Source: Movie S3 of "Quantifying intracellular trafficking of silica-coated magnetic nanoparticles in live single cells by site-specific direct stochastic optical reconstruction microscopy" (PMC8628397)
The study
The authors give cultured cells of three lines (HEK293, NIH3T3 and RAW 264.7) fluorescent silica-coated magnetic nanoparticles, use super-resolution and wide-field microscopy to locate and count the particles in single live cells, and test the particles' toxicity.

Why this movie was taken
It follows particles over time in a live RAW 264.7 cell (mouse macrophage line), to look at how they behave in relation to the nucleus. The cell had been incubated for 5 h with 50 nm particles: a cobalt ferrite core in a silica shell containing the dye rhodamine B isothiocyanate. Left panel: wide-field fluorescence, particles in red on black. Right panel: the same fluorescence merged with a differential interference contrast (DIC) image of the cell in grey. The caption says the movie corresponds to 2000 frames out of 25000; the frame interval is not given. No clock or scale bar is visible in the frames checked, and many frames in the file are repeats.

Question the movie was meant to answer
Where are the particles in the cell relative to the nucleus, and do their position and brightness change over time?

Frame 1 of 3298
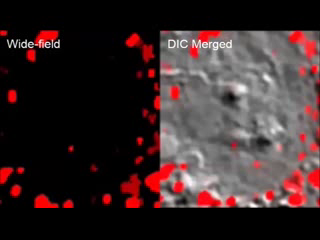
This macrophage has taken up silica-coated particles for 5 h and now holds most of them in the cytoplasm around a large, nearly particle-free central region, which is probably the nucleus: DIC shows it as fairly smooth, with two strong relief features that could be nucleoli. Macrophages like RAW 264.7 are professional engulfers. In other work, particles of this size enter mainly by endocytosis and macropinocytosis, and dynein then hauls the vesicles along microtubules toward the nucleus as they mature into late endosomes and lysosomes. The rhodamine in the silica shell reports the particles, not the compartment, so the vesicles are inferred. Still, the large bright patches crowding the granular cytoplasm below the nucleus and along its right flank are far bigger than one 50 nm particle could appear, even blurred by diffraction, and probably represent many particles packed into vesicles or vesicle clusters.

A few small, dim spots lie over the presumed nuclear area. They may be single particles or small groups, but wide-field imaging cannot say whether they are inside the nucleus or in cytoplasm above or below it. Intact 50 nm particles should be too large for normal nuclear pore transport, so the latter is likelier. The movie now tests whether these positions and intensities change.

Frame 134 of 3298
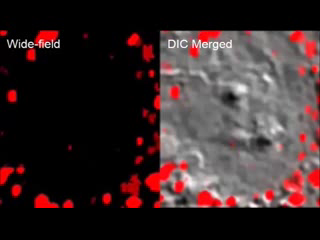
The macrophage keeps its main particle load in place, while the weak signals over the presumed nucleus come and go. The large cytoplasmic clusters hold their positions and shapes, as expected if they are crowded late endosomes or lysosomes with little net transport over this interval, though their near-saturated display could hide modest brightness changes.

Of the two clearest spots over the nuclear region, the one nearer the right flank persists at first, then drops to at most a faint trace and stays that way. The other flickers: it loses about two thirds of its brightness, regains most of it within about a dozen frames, and ends dim with only a slight shift. A third flashes several times beside the upper presumed nucleolus and fades. None visibly travels to the nuclear edge, which argues against sideways transport out of the region. Quick dips and rebounds in place fit reversible on-off switching of the rhodamine. In the authors' recording of the same particles in HEK293 cells, most spots blink without moving. Small particle groups drifting out of focus would look similar here, and bleaching could explain only the lasting loss. Nothing here shows nuclear entry or exit.

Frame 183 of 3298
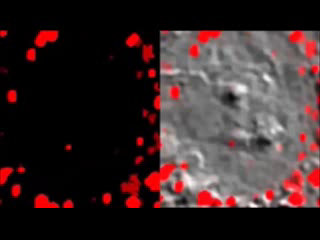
The weak signal over the presumed nucleus, a few spot widths to the side of the lower nucleolus-like feature, is fluctuating reversibly rather than being lost. It brightens, falls to almost nothing, then returns strongly within about one spot width of where it was. This recovery rules out permanent bleaching as the cause of its dimming. The simplest cause is reversible switching of the rhodamine into and out of dark states. The same particles blink in place in the authors' HEK293 recording, so a shell holding many dyes does not average the blinking away on a high-contrast display. A particle or small group bobbing through the focal plane in a tethered vesicle would look the same, and one focal plane cannot separate the two. A second particle arriving at the same place is possible but less likely.

The macrophage's large cytoplasmic clusters again hold their positions, so the cell is not drifting sideways, though their saturated display could hide a slight focus change. No particle is seen crossing the nuclear boundary, and the spot's depth relative to the nucleus remains unknown.

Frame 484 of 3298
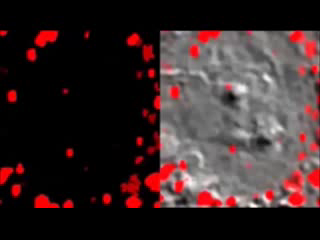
The small particle signal a few spot widths from the lower nucleolus-like feature stays local while its brightness switches. It brightens and holds for about half the interval, winks out for a moment, dims while wandering by about one spot width, then stays dark for most of some 50 frames apart from one brief flash. It returns strongly less than one spot width from where it was lost. Abrupt losses and returns at almost the same site fit dye switching at least as well as motion through the focal plane, whereas motor-driven transport should carry the group along a sustained path. Its identity across the gap is not certain, so a newcomer remains possible. A much dimmer spot nearby is visible both during the gap and after the return, so it is probably a separate particle or group.

Another signal appears beside the upper presumed nucleolus, close to where one flashed earlier, perhaps the same particles turning on again. At the periphery, one small cluster's outline and a neighbouring spot flicker from moment to moment, too quickly and reversibly to be read as vesicle movement, while the macrophage's large clusters stay put. Nuclear entry remains unproven.

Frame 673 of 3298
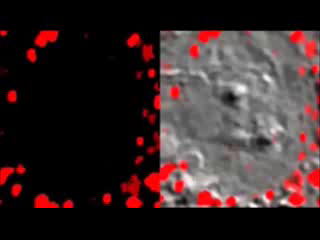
The macrophage's two clearest particle signals over the presumed nucleus now drop out in separate steps, without visible transport. The one beside the upper nucleolus-like feature flickers, reaches its brightest and then disappears, just as the lower one shrinks and dims with a shift of about half a spot width away from the granular cytoplasm. The lower signal then holds nearly steady before vanishing by the current frame. The shared first drop could reflect a slight focus change or movement of that cell region, or may be coincidence. The later loss looks more local, because the dim neighbour remains faintly visible in the merged view.

Each signal probably comes from particles whose dye has switched off or that have moved in depth, although bleaching below the display threshold is possible until they return. At the periphery, a small cluster repeatedly loses and regains its upward extension, and a signal near the upper edge of the view tends to brighten when the extension shows, so a small shared focus or tilt flicker is likelier than vesicle jostling. The main load stays put, and nothing crosses the nuclear boundary.

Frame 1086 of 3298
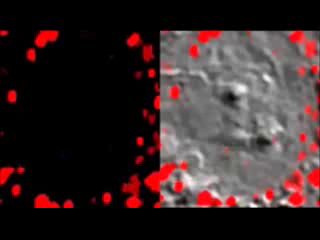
The macrophage still holds the particle group over the presumed nucleus that had vanished at the last note, so bleaching did not cause that loss. The signal comes back in about ten separate bright episodes, some lasting only a few frames and the longest several dozen, with near-complete losses between them, and has now nearly gone again. Over the interval it shifts by about one spot width, toward the granular cytoplasm. Such abrupt, repeated switching at almost the same place matches the dye blinking these particles show elsewhere. A vesicle bobbing in depth remains possible, but it would have to return to focus again and again.

In the granular cytoplasm, a small signal flashes against one cluster, which then looks stretched toward it before rounding up. It comes and goes many times in single moments, so it is probably flicker of a dim neighbouring particle rather than vesicle contact or fusion. The main load stays put, the signal beside the upper feature does not return, and no nuclear crossing is visible.

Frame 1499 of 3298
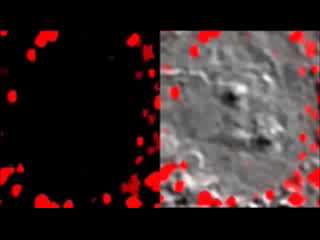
The macrophage's two small particle groups over the lower presumed nuclear area fluctuate partly together and partly independently. The usually brighter group and its dimmer neighbour on the right-flank side share one early bright stretch, then both fade. Next, the brighter group comes back in five short bursts, each lasting a dozen frames or so, before vanishing even from the merged view, while its neighbour shows only faint traces at other moments. A shared focus shift cannot explain these separate changes, so each group's own dye switching, or its own movement in depth, probably dominates. The brighter group's bursts fall about one spot width from its early position, farther from the granular cytoplasm, and its neighbour stays within about one spot width, so neither shows directed transport here.

In the cytoplasm, a small cluster's upward extension and the signal near the upper edge of the view flicker throughout, often in the same moments. Such quick, linked flicker is more likely a small focus or display effect than vesicles changing shape. The main load stays outside the presumed nucleus, and no boundary crossing is seen.

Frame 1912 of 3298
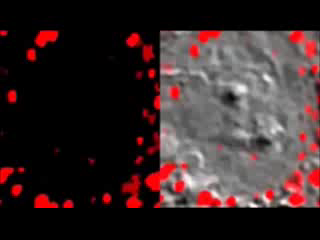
The macrophage continues to hold small particle groups over the presumed nucleus without carrying any visibly to its edge, but the two lower groups swap prominence. The usually dimmer one, on the right-flank side, strengthens from a trace, fades, briefly vanishes and then stays on, ending about one spot width nearer the right flank. That drift is too small to imply motor transport.

The usually brighter group is dark for most of the interval. It flashes strongly once and more weakly twice, each time for only a few frames and close to its earlier site, then shows faintly about one spot width farther from its neighbour at the end. No approach path is visible for that last signal, so it may be the same group after a shift in the dark or a newcomer. Brief full-strength flashes separated by long dark gaps suggest dye switching, with movement in depth as the alternative.

The signal near the upper edge of the view flickers too fast to be tied to either lower group, but brightens mostly when a peripheral cluster's upward extension shows, so those two probably share a slight focus or display fluctuation. The main cytoplasmic load stays put.

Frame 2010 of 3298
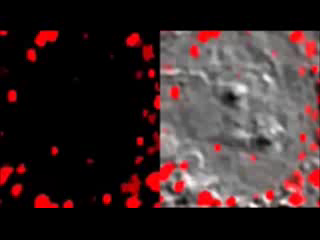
The macrophage's brighter particle group over the lower presumed nuclear area switches strongly into view, while its neighbour on the right-flank side stays faint but steady. The group is the weak signal that had just appeared. It vanishes from the fluorescence view, then returns abruptly at nearly full brightness, less than one spot width from where it was, and holds to the end of the interval. Since the neighbour barely changes, a shared focus or illumination shift cannot explain the brightening. The dye probably switched on, or the group moved into focus and stayed there; a newcomer remains possible.

A particle signal also flashes above the upper nucleolus-like feature and fades almost at once, with no visible approach.

The peripheral cluster's upward extension and the signal near the upper edge of the view flicker on and off within a few frames, largely together. That pairing suggests a slight shared focus or display fluctuation rather than jostling of the cluster. The main load stays outside the presumed nucleus, and no boundary crossing is visible.

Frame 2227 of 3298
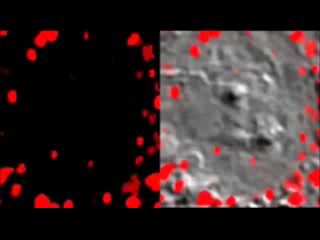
The macrophage now keeps its brighter particle group over the lower presumed nuclear area in view throughout. This is a long steady stretch for a signal that used to vanish and return. The group steps about half a spot width toward the granular cytoplasm, partly reverses, then shifts out again. Its dimmer neighbour makes a smaller shift the same way, but later. The large clusters do not move, so this is local motion rather than drift of the whole image. The back-and-forth steps suit loosely tethered vesicles better than sustained motor transport.

The signal above the upper nucleolus-like feature returns more strongly than in its earlier flash, switching on and off several times while wandering about one spot width, then fades. Dye switching or movement in depth could do this.

The peripheral cluster's extension and the signal near the upper edge of the view flicker through the whole interval and tend to show at the same moments, while the lower groups do not follow them. A slight focus or tilt fluctuation acting on these two is therefore likelier than jostling of the cluster or a change in illumination. No particle crosses the presumed nuclear boundary.

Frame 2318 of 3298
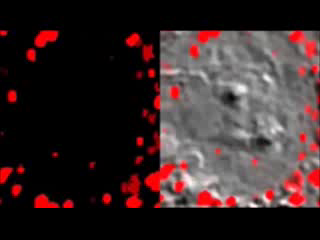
The macrophage again shows the particle group above the upper nucleolus-like feature. It rises from a trace to a strong signal, drops out briefly, returns as strongly, then fades to a faint mark in the merged view and is lost. Its return within a spot width of the trace shows that the earlier fading was not bleaching. The quick drop and recovery suggest dye switching, although a vesicle moving in depth remains possible.

The signal near the upper edge of the view and the peripheral cluster's extension keep flickering while this group changes. They are sometimes absent when it is bright and sometimes present, so there is no consistent opposition between them, and nothing here points to a shared cause for all three.

Over the lower presumed nuclear area, the brighter group holds steady until the very end, when it dims and shrinks to about its neighbour's size. The neighbour persists at that moment, so the dip is probably local, and a single dip cannot say whether it will last. The main load stays put, and no particle visibly crosses the presumed nuclear boundary.

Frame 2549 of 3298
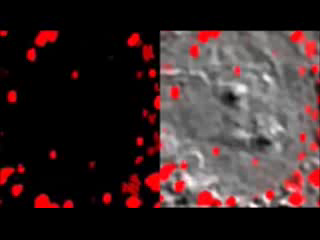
The macrophage still holds the particle group above the upper nucleolus-like feature, which comes back strongly at the end of this interval after being nearly absent throughout. Only faint traces show in the merged view along the way, within about one spot width of where the signal reappears, and no approach path is visible. This further return again argues against bleaching and favours a group that stays nearly in place while its dye switches or it moves in depth, although a newcomer cannot be excluded.

The brighter lower group recovers almost at once from its dip and stays in view. It drifts by about half a spot width toward the granular cytoplasm, then mostly returns. Its neighbour stays dimmer and wanders back and forth within about one spot width, as expected of loose tethering rather than sustained motor transport. The signal near the upper edge of the view flickers weakly and is at most a trace when the upper group returns, so shared brightening is unlikely. The main load stays put, with no visible boundary crossing.

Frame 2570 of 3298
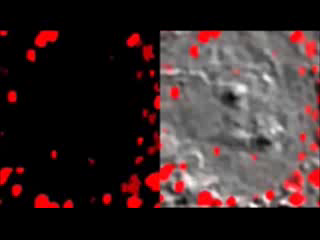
The macrophage's particle group above the upper nucleolus-like feature switches off abruptly. The signal holds strongly, shifts by a fraction of a spot width, then drops from the fluorescence view, leaving a faint trace in the merged view at nearly the same place. Transport should have left a path. An abrupt loss in place fits dye switching, or a laterally confined vesicle moving in depth, and the interval is too short to say whether the loss will last.

The loss looks local. The brighter lower group loses hardly any brightness as it happens, and its dimmer neighbour holds about the same brightness while moving by less than one spot width, as loose tethering would allow. A small spot on the cell's right flank does shrink at that moment, but it also shrinks while the upper group is at its brightest, so the two are not linked. The peripheral cluster lost its upward extension earlier, while the upper group was still bright, so that change is separate too. The main load stays put, and no boundary crossing is visible.

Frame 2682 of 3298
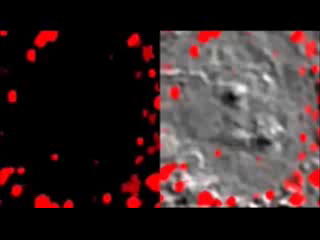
The macrophage lets its two particle groups over the lower presumed nuclear area creep in different directions, which excludes drift of the whole image. After some jitter, the brighter group edges toward the granular cytoplasm over the second half of the interval, by less than half a spot width. Its dimmer neighbour slides under a spot width toward the right flank while fading to a trace. Slow motor hauling could begin this way, but steps this small still fit loosely tethered vesicles being jostled, as earlier excursions reversed.

The upper group comes straight back to nearly full brightness at the start, at the place where it had dropped out, then is lost within about twenty frames and shows only weak traces. A gap that short, with recovery in place, suggests dye switching more than travel out of focus and back.

The peripheral cluster's upward extension appears, goes and reappears alongside the signal near the upper edge of the view, both clearest at the same moment. That strengthens the case for a slight shared focus or tilt change; brighter illumination is unlikely, because the lower groups do not brighten with them. The main load stays put, and nothing visibly crosses the presumed nuclear boundary.

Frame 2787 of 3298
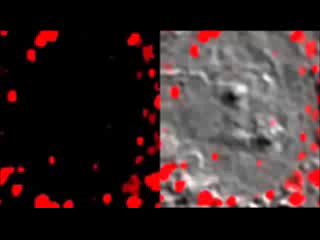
The macrophage continues to let its brighter particle group over the lower presumed nuclear area creep toward the granular cytoplasm, the same direction as in the last note. It moves about half a spot width, in small steps with pauses, the clearest at the end. Slow motor hauling or cytoskeletal flow is now somewhat more plausible, but the displacement is still within the range of a loosely tethered vesicle. Its dimmer neighbour strengthens from a trace while moving away from the lower nucleolus-like feature, partly back and out again, which looks more like jostling.

A new weak signal appears partway through beside that nucleolus-like feature, on the side facing the upper one, and persists without a visible approach, so it probably came into focus. The upper group flashes once and is lost.

The peripheral cluster's extension and the upper-edge signal twice show together and fade together, strengthening the shared focus or tilt explanation. The main load stays put; no boundary crossing is visible.

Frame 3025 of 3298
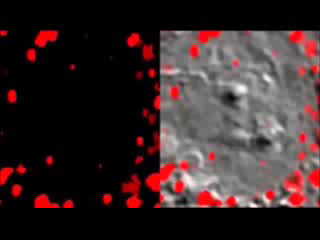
The macrophage does not keep hauling its brighter particle group over the lower presumed nuclear area. The group slips about half a spot width or more further toward the granular cytoplasm below, winks out almost completely for a moment, then reverses and ends displaced sideways by less than half a spot width. That reversal weakens the motor-hauling or cytoskeletal-flow idea I raised in the last note and favours a jostled, loosely tethered vesicle, while the wink in place looks like dye switching. Its dimmer neighbour fades almost away, then reappears faintly up to one spot width toward the right flank.

The upper group flashes strongly near the start, about one spot width farther from the upper nucleolus-like feature than before, goes nearly dark, and returns clearly at the same place at the end. The signal beside the lower nucleolus-like feature fades meanwhile, so the two share no brightness trend.

The peripheral cluster's extension and the upper-edge signal still flicker largely together, with exceptions at single moments, so a slight shared focus or tilt fluctuation remains the better reading. The main load stays put, with no visible boundary crossing.

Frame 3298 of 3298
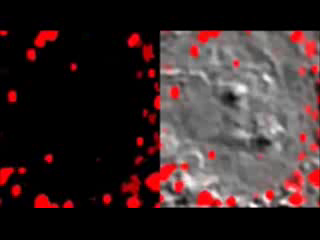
The macrophage ends the movie with its small particle groups still over the presumed nucleus and none seen hauled to its edge. The brighter lower group stays bright, goes back and forth by a fraction of a spot width and finishes slightly farther from the granular cytoplasm. Its dimmer neighbour drops out, returns as a trace and edges roughly one spot width toward the lower nucleolus-like feature, opposite to its earlier excursion away from it. The upper group is on for most of the interval, switching repeatedly between dark and strong at nearly the same place and ending strong, so permanent bleaching again cannot explain its dimming.

The peripheral cluster's upward extension keeps flickering along with the signal near the upper edge of the view. A small bump on the larger cluster beside it shows only for isolated moments, so it is no evidence of a vesicle passing between them.

Throughout, the main load has stayed cytoplasmic while small groups fluctuated, probably through dye switching with some movement in depth. If it is one object throughout, the brighter lower group has shifted about four spot widths since the start, toward the granular cytoplasm and away from the right flank, so it is only locally confined. No boundary crossing was visible, and wide-field imaging cannot establish nuclear entry.

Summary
This macrophage holds most of its particle load in the cytoplasm around a nearly particle-free central region, probably the nucleus. Macrophages usually take such particles up by endocytosis or macropinocytosis and move the vesicles inward on microtubules, but uptake preceded this movie. Times are file frames, many of them repeats.

The large clusters, probably packed late endosomes or lysosomes, stay put from frame 1 to 3298. Small groups over the presumed nucleus behave differently. The two clear ones at frame 1 are gone from the fluorescence view by 673, but signals return at nearby sites, so they were probably not destroyed or exported. The brighter lower group comes back about ten times by 1086, goes dark after about 1393 except for brief flashes, and from 1957 stays on almost continuously. Its dimmer neighbour strengthens from about 1620. A group above the upper nucleolus-like feature comes and goes from 1981 and is on most of the time after 3019.

The groups also move slowly. If it is one object, the brighter lower group shifts about four spot widths from frame 1 to 3298, its largest step during a dark gap near 1800 to 1909. From 2010 on, when it is nearly always visible, it moves about one and a half, and its spread keeps growing rather than levelling off. Confinement is therefore only local.

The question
The movie answers partly. Most particles lie outside the presumed nucleus throughout (frames 1, 673, 2010, 2570 and 3298). Position and brightness do change, mainly for the small groups: brightness switches within a few frames, and positions drift by one to several spot widths, while the large clusters barely move, though saturation could hide brightness changes in them. No crossing of the presumed nuclear boundary was visible. Wide-field imaging cannot tell whether the small groups are inside, above or below the nucleus. There is no nuclear stain or stated frame interval, and the DIC view barely changes, so it may be a still image. In the authors' Hoechst-stained RAW 264.7 cell (Movie S2), most spots also lie off the nucleus, but one overlaps the stain.

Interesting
First, small groups switch off and on near the same site (673 to 1086, 3025 to 3298). This is probably reversible dark states of the dye: in the authors' HEK293 recording (Movie S1) most spots of these particles blink in place. I am moderately confident; vesicles moving in depth, focus drift and newcomers remain alternatives. Immobilised particles under the same illumination, plus three-dimensional tracking with nuclear envelope and lysosome markers, would test it.

Second, from 2010 to 3298 the three small groups end farther apart: the brighter lower one nearer the granular cytoplasm, its neighbour nearer the right flank, the upper one farther from its nucleolus-like feature. This could be slow outward transport, a change in cell shape, or undirected wandering. Confidence is low, since identities are uncertain across gaps. Tracking many cells with and without nocodazole or a dynein inhibitor would help.

Third, a peripheral cluster's extension and a signal at the upper edge flicker within a few frames all through the movie and largely in step, while other particles do not follow. Slight focus or tilt jitter at one depth could do this, or a recording effect; it is not good evidence of vesicle contact or jostling. Confidence is low to moderate. Unsaturated imaging with a fixed bead as focus reference would settle it.

